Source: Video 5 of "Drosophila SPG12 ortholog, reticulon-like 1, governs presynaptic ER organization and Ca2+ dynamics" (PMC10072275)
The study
The authors compare wild-type third-instar Drosophila larvae with larvae lacking Rtnl1, a protein that shapes tubular ER, and examine ER and calcium in the presynaptic terminals of motor neurons at the neuromuscular junction.

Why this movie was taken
It is the wild-type recording for cytosolic calcium. Ib-GAL4 drives two markers in type Ib motor neurons: myr::GCaMP6s (green, a calcium sensor on the cytosolic face of the plasma membrane, brighter when calcium rises) and tdTom::Sec61β (magenta, ER membrane). The larva is dissected, and the cut nerve is drawn into a pipette and stimulated electrically at 30 Hz (2 s in the matching figure); "STIM" marks the stimulation period. The terminal is on muscle 1, segments A4-A6. Single panel, widefield microscope; cytosolic recordings were acquired at 50 frames per second. The printed clock runs from 00:00 to 00:19 (seconds). Scale bar 10 µm.

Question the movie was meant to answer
Does presynaptic cytosolic calcium change when the nerve is stimulated and, if so, when, where and for how long?

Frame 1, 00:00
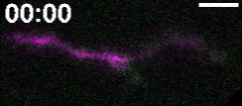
The motor nerve terminal is at rest, its voltage-gated calcium channels presumably closed and its cytosolic calcium held low. This is a type Ib glutamatergic axon ending on larval muscle 1, normally a string of boutons packed with synaptic vesicles and active zones. Tubular ER runs through such terminals continuous with the axonal ER; here tdTom::Sec61β marks it as an unbroken strand with thicker patches, strong along one half of the terminal and weak in the other half and in a short side branch. The strong part is probably the axon-side end, with ER thinning toward the tips, though part of the terminal lying out of focus could also dim it.

In other work, each action potential opens Cacophony channels at active zones, calcium enters and triggers vesicle fusion, and buffers, plasma-membrane pumps, ER SERCA and mitochondria then clear it. With the nerve cut from the CNS, firing should come mainly from the electrode. A 30 Hz train delivers spikes faster than calcium can be cleared, so calcium should build up.

The membrane-tethered GCaMP6s will report that rise. For now it is barely above background, faintly visible in the ER-poor branches, which gives the baseline for any response.

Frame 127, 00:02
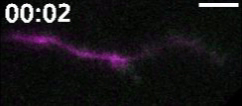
The terminal stays at rest: over these two and a half seconds, before any STIM mark appears, myr::GCaMP6s remains barely above background along the main strand and in the side branch, varying no more than the noise. Calcium leak and extrusion are therefore probably in balance, and the severed axon shows no sign of spontaneous bursts. GCaMP6s signals decay over hundreds of milliseconds or longer, so a burst should have been caught, although a lone spike or a calcium rise confined to one active zone could be lost in this dim signal.

The ER also keeps its layout, with tdTom::Sec61β still continuous and strongest in the same half. Individual tubules could be moving, but widefield imaging would not resolve them. This steady ER signal matters for what follows, because it argues against drift or muscle movement as the cause of any later GCaMP change that leaves it unaffected.

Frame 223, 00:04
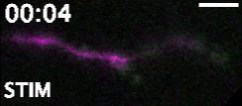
Stimulation has just begun, and the terminal may be showing the first calcium entry. For nearly two seconds before the STIM mark the terminal stayed at rest, with myr::GCaMP6s no brighter than before. The mark is new in the latest frame, at most about 40 ms into the train, and the sensor there looks slightly brighter in the ER-poor half, most at its far-end bouton. The side-branch tip and the ER-rich boutons are still within their flicker. The step is barely above noise, so only a continued rise would confirm it.

At 30 Hz only one or two action potentials can have arrived, each probably opening Cacophony channels briefly. So weak a signal fits GCaMP6s, which binds calcium cooperatively and brightens over several spikes, so it lags the calcium itself. Seeing it first in the ER-poor half need not mean that calcium rises there first, because strong tdTom::Sec61β could hide a small GCaMP change in the other half.

The ER strand keeps its position and brightness, so movement is an unlikely cause.

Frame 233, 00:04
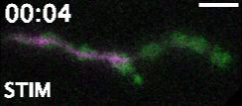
The terminal is now clearly accumulating calcium, which confirms the hint at train onset. Over about 0.2 s, roughly six more stimuli, myr::GCaMP6s climbs steadily in every bouton, to about three to four times its resting brightness. Calcium is probably entering through Cacophony channels faster than buffers and pumps remove it, although the sensor's slow kinetics also smooth the spikes into a ramp.

The rise outlines rounded boutons along the ER-poor half and side branch, with dimmer necks between them. Boutons hold most active zones and more membrane than the necks, so both entry and sensor abundance may shape this pattern. The ER-rich and ER-poor boutons all leave baseline within about 0.1 s of train onset and then climb together, as expected if action potentials, which would cross the arbor in milliseconds, invade all of it. The response stands out sooner in the side branch and ER-poor half because little ER signal overlies it there, so this gives no evidence of a travelling calcium wave.

GCaMP6s also emerges beside the ER-rich strand, which keeps its course. Its paler look probably comes from signal overlap, not ER loss.

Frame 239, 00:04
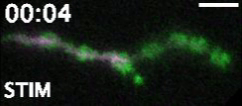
Calcium is still building throughout the terminal, with no plateau yet. In roughly 0.12 s, time for about four more stimuli, the rise in myr::GCaMP6s above rest grows by a further two-thirds or more in the side-branch boutons, the ER-poor half and the boutons along the ER-rich strand alike. Channel entry probably still outpaces clearance, although cooperative, slow calcium binding by the sensor means part of this rise may report earlier spikes.

The ER-rich half now visibly takes part: GCaMP6s swells out on both sides of the tdTom::Sec61β strand at each bouton, while the necks between stay dimmer. This fits a plasma-membrane sensor surrounding an ER core, and it supports the view that this half only seemed late because ER signal masked it. Boutons far apart brighten together, as expected if action potentials invade the whole arbor.

The ER holds its course, so movement does not explain the rise. Cytosolic signal alone cannot show whether the ER is taking up calcium or releasing it.

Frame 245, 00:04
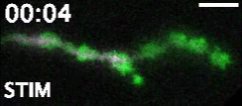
Calcium keeps accumulating across the whole terminal, and the rise now shows clearly in the necks between boutons. Over roughly 0.12 s, about four more stimuli, myr::GCaMP6s brightens step by step with no sign of levelling off: the signal above rest grows by about a third to two-fifths in every bouton, from the axon side to the far end. The dim bouton just past the branch point fills in visibly, and the small side-branch tip gains as much as the rest. So even a rise in boutons of different size, brightness and ER content suggests that the same spike train drives entry everywhere.

Along the ER-rich strand, the neck before the branch shifts from mostly tdTom::Sec61β to a mixed signal while keeping its course. Calcium there is probably rising too, through diffusion from neighbouring boutons or entry across the neck's own membrane, although widefield blur from bright boutons could contribute. Boutons still outshine necks, consistent with their greater channel-bearing and sensor-bearing membrane.

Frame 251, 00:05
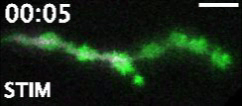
The terminal is still gaining calcium everywhere, though the proportional gain is getting smaller. In roughly 0.12 s, about four more stimuli, the myr::GCaMP6s signal above rest grows by some 15 to 30 per cent. The middle and axon-side boutons gain most, and GCaMP6s increasingly overlies tdTom::Sec61β there. The ER-poor boutons also keep climbing, by around 15 per cent each, which their dimmer, more granular signal makes easy to overlook.

Calcium entry per spike therefore still exceeds removal by extrusion and uptake, but the two are probably drawing closer, since pumps work faster as calcium rises. A sensor nearing saturation would slow in the same way. The brightest spots in the branch-point bouton are just reaching the top of the display range, so further gain there will be hidden; the ER-poor boutons remain well below it.

Unequal brightness between boutons could reflect channel number, sensor abundance or focus, so it does not rank their calcium. The ER strand keeps its course.

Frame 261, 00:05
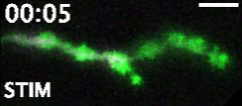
The terminal's calcium is approaching a steady state but is still rising. Over 0.2 s, about six more stimuli, myr::GCaMP6s gains only some 7 to 16 per cent in the axon-side and ER-poor boutons, at roughly a quarter to half the speed of the previous interval. The necks along the ER-rich strand also keep brightening slightly. An equal interval early in the train brought a climb of several-fold. Channel entry is therefore probably being matched more and more closely by pumps, buffers and organelle uptake, although sensor saturation remains possible.

The middle, branch-point and side-branch-tip boutons now reach the top of the display range, so their flatness says little about their calcium; the boutons below that limit are the ones that show a real slowing.

The arbor jitters by a few tenths of a micrometre, with GCaMP6s and tdTom::Sec61β moving together. It did the same before stimulation, so this is probably background movement of the preparation rather than a contraction evoked by transmitter release.

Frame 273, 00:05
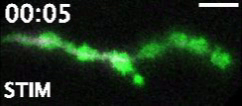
The terminal is now holding its calcium at a raised, nearly steady level while the train continues. Over roughly a quarter of a second, about seven more stimuli, myr::GCaMP6s in the ER-poor boutons varies no more than the flicker, and only the axon-side bouton still gains slightly, by about 6 per cent. This is the first interval in which most boutons are level. Each spike probably still admits calcium, with extrusion and uptake into ER and mitochondria now removing about as much between spikes. A sensor near saturation would look equally flat. The middle, branch-point and side-branch-tip boutons are at the display limit and cannot be judged.

If the sensor were fully saturated, boutons would stay flat for a while once spikes stop, so the start of the fall after the train will be informative. Necks also remain raised but dimmer than boutons.

The whole arbor moves by up to a few tenths of a micrometre with both markers together, as it did before stimulation, and the ER strand keeps its course.

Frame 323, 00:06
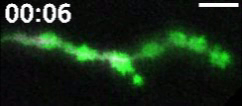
The train has just ended, and the terminal's calcium signal is still high. For almost all of this one-second interval, while nearly 30 more stimuli arrived, myr::GCaMP6s stayed on its plateau; the axon-side bouton crept up by about 5 per cent during the first half and then levelled. Boutons of both halves and the side branch stayed bright, with dimmer necks. The terminal therefore probably kept calcium entry and removal in balance for more than a second, although sensor saturation could still hide slow changes, and the three brightest boutons sit at the display limit.

The STIM mark, shown for 2.0 s or about 60 stimuli in all, is gone only in the latest frame, at most about 40 ms after the mark was last shown, and no bouton has clearly dimmed. Channel entry has probably stopped, so pumps and organelles should now remove calcium unopposed, but slow unbinding from GCaMP6s would delay the visible fall. Persistent brightness here does not prove that free calcium remains equally high.

The tdTom::Sec61β strand remains continuous. Both markers again make small, partly reversible shifts together, which fits movement of the muscle or preparation rather than ER remodelling.

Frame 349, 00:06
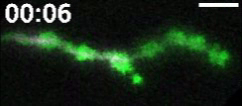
The terminal has started to clear its calcium now that the train is over. The fall begins within roughly 0.1 to 0.2 s, and over half a second myr::GCaMP6s loses about 13 to 16 per cent of its rise in the axon-side bouton and in every bouton of the ER-poor half alike. With channels probably closed, plasma-membrane pumps and uptake into ER and mitochondria should be lowering free calcium, and GCaMP6s then loses its calcium more slowly. In other work on larval motor terminals, blocking the plasma-membrane calcium pump slows this recovery (PMC4282566; PMC5818553).

The fall is shallow: every bouton remains far above rest. The middle bouton, the branch-point bouton and the side-branch tip appear to change least, but they were at the display limit, which hides an early drop, so they need not clear calcium more slowly. Because the other boutons start to dim promptly, the sensor was probably not deeply saturated; residual calcium and sensor kinetics could still make the start gentle.

The tdTom::Sec61β strand keeps its course, so the dimming is unlikely to be movement, though slight defocus could contribute in the ER-poor half.

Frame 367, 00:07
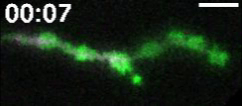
The terminal keeps clearing calcium, at much the same pace in both halves. Over roughly a third of a second, myr::GCaMP6s loses about another 10 to 14 per cent in the axon-side bouton and in all the ER-poor boutons. The middle bouton and the side-branch tip now dim visibly too as they drop away from the display limit, which supports the earlier idea that their brightness had masked the start of the fall. The branch-point bouton, still partly at that limit, changes least.

The necks beside the middle bouton and toward the axon return to a more tdTom::Sec61β-dominated signal, reversing their change during the train. Their GCaMP6s falls by about the same fraction as the boutons', so the ER probably shows through there first because the neck signal was weaker, not because necks clear faster.

Fading at similar times in separated boutons suggests local removal by pumps and organelles throughout the arbor, rather than calcium draining along it. The arbor barely moves, so defocus is a less likely cause.

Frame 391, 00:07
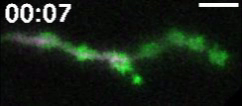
The terminal is still clearing calcium, and every bouton now falls together. Over roughly half a second, myr::GCaMP6s loses about 13 to 21 per cent of its remaining rise at the axon-side, middle and branch-point boutons, at the side-branch tip and throughout the ER-poor half. The branch-point bouton, until now one of the steadiest, joins as fast as the rest once it leaves the display limit, and tdTom::Sec61β shows through again there and in the axon-side bouton. The late start at the brightest sites was therefore probably a display effect rather than slow local clearance.

About 1.4 s after the train, every bouton is still well above rest, whereas most of the rise took about half a second. Pumps and organelles must remove a load that channels delivered quickly, and GCaMP6s releases calcium slowly, so free calcium has probably fallen further than the signal suggests.

The ER strand keeps its course; its greater visibility probably reflects less GCaMP6s overlap, not added ER.

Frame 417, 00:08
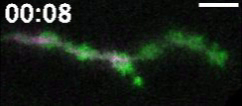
The terminal is still clearing calcium along its whole length. Over roughly half a second, myr::GCaMP6s loses about 16 to 21 per cent of its remaining rise in most boutons, the side-branch tip and the middle bouton included; the bouton just past the branch point loses least, by somewhat under 10 per cent. The middle bouton's bright signal gives way to a paler mix in which the tdTom::Sec61β strand shows through, and ER signal again dominates the core of the axon-side bouton. With no site at the display limit any longer, this parallel fall shows that ER-rich and ER-poor boutons clear calcium at similar rates.

The fall is gradual, with no step or rebound, so there is no sign of renewed firing or a large late calcium release. About two seconds after the train, the signal is near half its plateau in the boutons whose peak was not clipped. In other work, calcium in these terminals recovers faster than this: a time constant near 0.15 s with a chemical dye after a 2 s, 80 Hz train (PMC4282566). Slow unbinding from GCaMP6s, and perhaps its own calcium buffering, probably stretch the visible tail.

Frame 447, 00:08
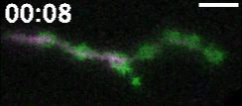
The terminal is still clearing calcium, again at similar rates throughout. Over roughly 0.6 s, myr::GCaMP6s loses about 13 to 25 per cent of its remaining rise, with the side-branch tip and far-end bouton falling as fast as any. The branch-point bouton fades too, leaving tdTom::Sec61β dominant along its axon-facing side and in the neck leading to it. Boutons with much ER and boutons with little therefore still decline together, as expected if the same clearance machinery and the same sensor kinetics act everywhere, and all of them remain above baseline.

The arbor shifts back and forth, with the ER-poor half seeming to move most and ending roughly half a micrometre or more toward the axon side. Because this comes more than two seconds after the train, such movements need not be evoked twitches; spontaneous muscle movement or disturbance of the preparation fits as well. The dimming is gradual despite these reversals, so movement alone is an unlikely cause.

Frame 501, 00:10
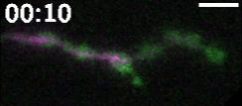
The terminal is still clearing calcium, with a further 30 to 40 per cent of the remaining myr::GCaMP6s rise lost in about one second at almost every site. The side-branch tip loses its standout brightness, and in the middle and axon-side boutons GCaMP6s shrinks to a dim margin around a core where tdTom::Sec61β shows through, as expected when a plasma-membrane sensor fades around a steady ER strand.

In the ER-poor half, the far-end bouton looks brighter than its neighbours and the bouton just past the branch point looks like a faint patch. Measured against their own plateaus, though, both keep about the same share, roughly 30 per cent, close to the axon-side bouton's, so their different looks mostly reflect different starting brightness, focus and overlap with ER. The ER-rich boutons hold at least as much signal, but the ER marker makes it less obvious.

The decay is close to exponential by now, with a time constant of about 2.5 to 3 s at most sites. More than three seconds after the train, residual calcium and slow sensor unbinding probably sustain the remaining signal.

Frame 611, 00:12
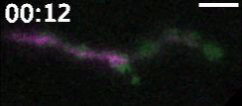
The terminal has brought its calcium much closer to rest, and it has done so in both halves. Over a little more than two seconds, myr::GCaMP6s falls to about a tenth to a fifth of its plateau: near 12 per cent in the axon-side bouton and the boutons around the bend, and nearer 15 to 20 per cent at the far end and just past the branch point. The side-branch tip also fades, now well below its peak. Pumps and organelle uptake have probably removed most of the load, with the slowest phase reflecting weak driving of pumps near resting calcium, gradual release from buffers or mitochondria, and sensor unbinding.

The ER-rich half looks quieter than it is, because a continuous tdTom::Sec61β strand again dominates it; its middle and branch-point boutons in fact hold as much sensor signal as any in the ER-poor half. There is therefore no clear lag of ER-poor boutons behind ER-rich ones. The slightly larger remainder just past the branch point could reflect local removal, but focus and sensor abundance may explain it. No bouton shows a lasting rebound, so renewed firing is unlikely.

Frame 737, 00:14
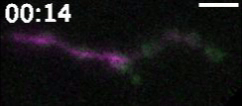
The terminal is in the last, slow part of its calcium recovery, and all boutons approach rest in parallel. Over about two and a half seconds the remaining myr::GCaMP6s rise drops by roughly half at the axon-side, middle and branch-point boutons, at the side-branch tip and throughout the ER-poor half, to about 5 to 10 per cent of plateau. The small remainder is easiest to see at the far end, in the side branch and just past the branch point, where little ER signal covers it. Pumps probably have little calcium left to remove, so residual release from buffers or mitochondria and sensor unbinding may set this pace. GCaMP bleaching could also contribute to so slow a fade.

At the bend, faint tdTom::Sec61β now outweighs GCaMP6s, confirming that some ER extends into the ER-poor half. The main ER strand keeps its course and brightness. More than eight seconds after the train, recovery has taken far longer than the half-second rise, with no sign of renewed calcium entry.

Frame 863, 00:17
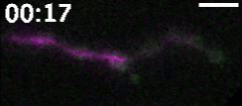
The terminal has almost finished returning to rest, nearly eleven seconds after the train. Over about two and a half seconds, myr::GCaMP6s fades a little further in every bouton, to roughly 2 to 6 per cent of its plateau. The bouton just past the branch point loses its rounded outline and merges into a faint strand running to the bend, the far-end bouton dims to a pale mix with weak tdTom::Sec61β, and the side-branch tip slips slightly too. Along the ER-rich strand a similar small remainder is largely hidden by the ER signal.

The remaining signal sits where the sensor was faintly visible before stimulation, so most of it is probably resting fluorescence rather than trapped calcium. Leak and extrusion are probably close to balance again, although GCaMP bleaching could make recovery look more complete than it is. No bouton holds a lasting calcium load. The main ER strand stays continuous, with no sign of lasting rearrangement at this resolution.

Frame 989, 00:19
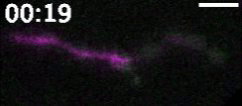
The terminal is now essentially back at rest, about 13 seconds after the train. Over roughly two and a half seconds, myr::GCaMP6s slips by only a few per cent of its plateau or less: the axon-side bouton, side-branch tip and far-end bouton end slightly dimmer, leaving a haze much like the signal before stimulation. Calcium leak and extrusion are therefore probably balanced again, although GCaMP bleaching or slight focus changes could account for these last small losses.

No late calcium rise appears, so the response was one train-locked event. Calcium rose throughout the arbor, reaching most of its plateau within about half a second and showing most strongly in boutons. It held near that plateau until stimulation ended, then fell over many seconds at similar rates everywhere, with sensor unbinding probably stretching the tail.

The tdTom::Sec61β strand remains continuous despite small shifts of the whole arbor, so the ER outlasts the calcium load without visible reorganisation. This recording cannot show how much calcium the ER took up.

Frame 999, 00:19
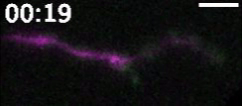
The terminal stays at rest through this last fraction of a second. Residual myr::GCaMP6s in the side branch, at the far-end bouton and just past the branch point varies no more than the flicker, so calcium leak and extrusion are probably still balanced. So short an interval cannot separate a true resting level from the last trace of a very slow tail, or from gradual bleaching.

In the branch-point bouton, tdTom::Sec61β changes texture from frame to frame, looking at times like a small ring and at times like a compact patch. ER tubules or sheets could be shifting there, but the change reverses within frames while the arbor makes small movements, so noise and slight focus changes are likelier than remodelling. The main strand remains continuous toward the axon, which supports the view that the ER layout survived the stimulation at this resolution.

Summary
The motor terminal admits calcium with each action potential, probably through Cacophony channels, and removes it with plasma-membrane pumps and probably ER and mitochondrial uptake. It stayed at rest until clock 00:04, with myr::GCaMP6s barely above background. STIM was shown for 2.0 s, about 60 stimuli. All boutons, ER-rich and ER-poor, left baseline within about 0.1 s and had most of their rise by about half a second. Boutons showed it most strongly and the necks between them less, consistent with boutons holding most active zones and more sensor-bearing membrane. From just after 00:05 the signal held a plateau, probably because removal matched entry, although sensor saturation could look the same. After the train ended at 00:06, GCaMP6s began to fade within about 0.2 s and fell in parallel in both halves, with a half-decay near 2 s. The brightest boutons only seemed to fall last because they were at the display limit. By 00:10 roughly 30 per cent of the rise remained, by 00:14 5 to 10 per cent, and by 00:17-00:19 the terminal was near its starting state. The tdTom::Sec61β strand stayed continuous throughout, so no lasting ER rearrangement was visible.

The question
Yes: presynaptic cytosolic calcium rises when this nerve is stimulated. The movie answers clearly for occurrence and timing: GCaMP6s is at baseline until the STIM mark at 00:04, climbs with it, stays high to 00:06, and declines to near baseline by 00:17-00:19. It answers "where" at bouton scale: all visible boutons and, more weakly, necks respond together, but widefield blur hides active-zone differences. It answers "how long" only partly, because slow sensor unbinding stretches the decay, bleaching may exaggerate recovery, and three boutons clip at the peak. It shows one wild-type terminal, so it cannot show variability or the effect of losing Rtnl1.

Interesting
1. The tdTom::Sec61β signal drops about threefold or more beyond the branch point, yet peak GCaMP6s in the boutons there is only modestly lower than in the axon-side bouton. ER content may differ between branches without limiting calcium entry. Focus alone should have dimmed both markers alike, so I am fairly confident the drop is partly real. Confocal stacks or electron microscopy would test it.

2. ER-rich and ER-poor boutons lose signal at similar rates: half-decay about 1.9 s in the axon-side bouton and 1.7 to 2.4 s beyond the branch. ER amount therefore does not visibly set recovery here. The decay is slow compared with about 0.5 s for an earlier GCaMP in type Ib boutons (PMC5818553) and a 0.15 s time constant for a chemical dye (PMC4282566), so GCaMP6s could mask real differences. In the study's wild-type sister recordings, with 40 Hz trains, mitochondrial calcium rises during the train and stays up, and ER calcium rises more slowly and stays up, so both organelles probably take up part of the load. A faster sensor with SERCA or uniporter block would test their share.

3. The plateau holds for over a second while stimuli continue. It could mean entry and removal balance, channels inactivate, or the sensor saturates; the prompt fall afterwards argues against deep saturation. The single Rtnl1-mutant sister recording instead keeps climbing for about a second and a half, but one terminal each cannot show a genotype effect. A lower-affinity sensor, 10-60 Hz trains and recordings of transmitter release could separate these.

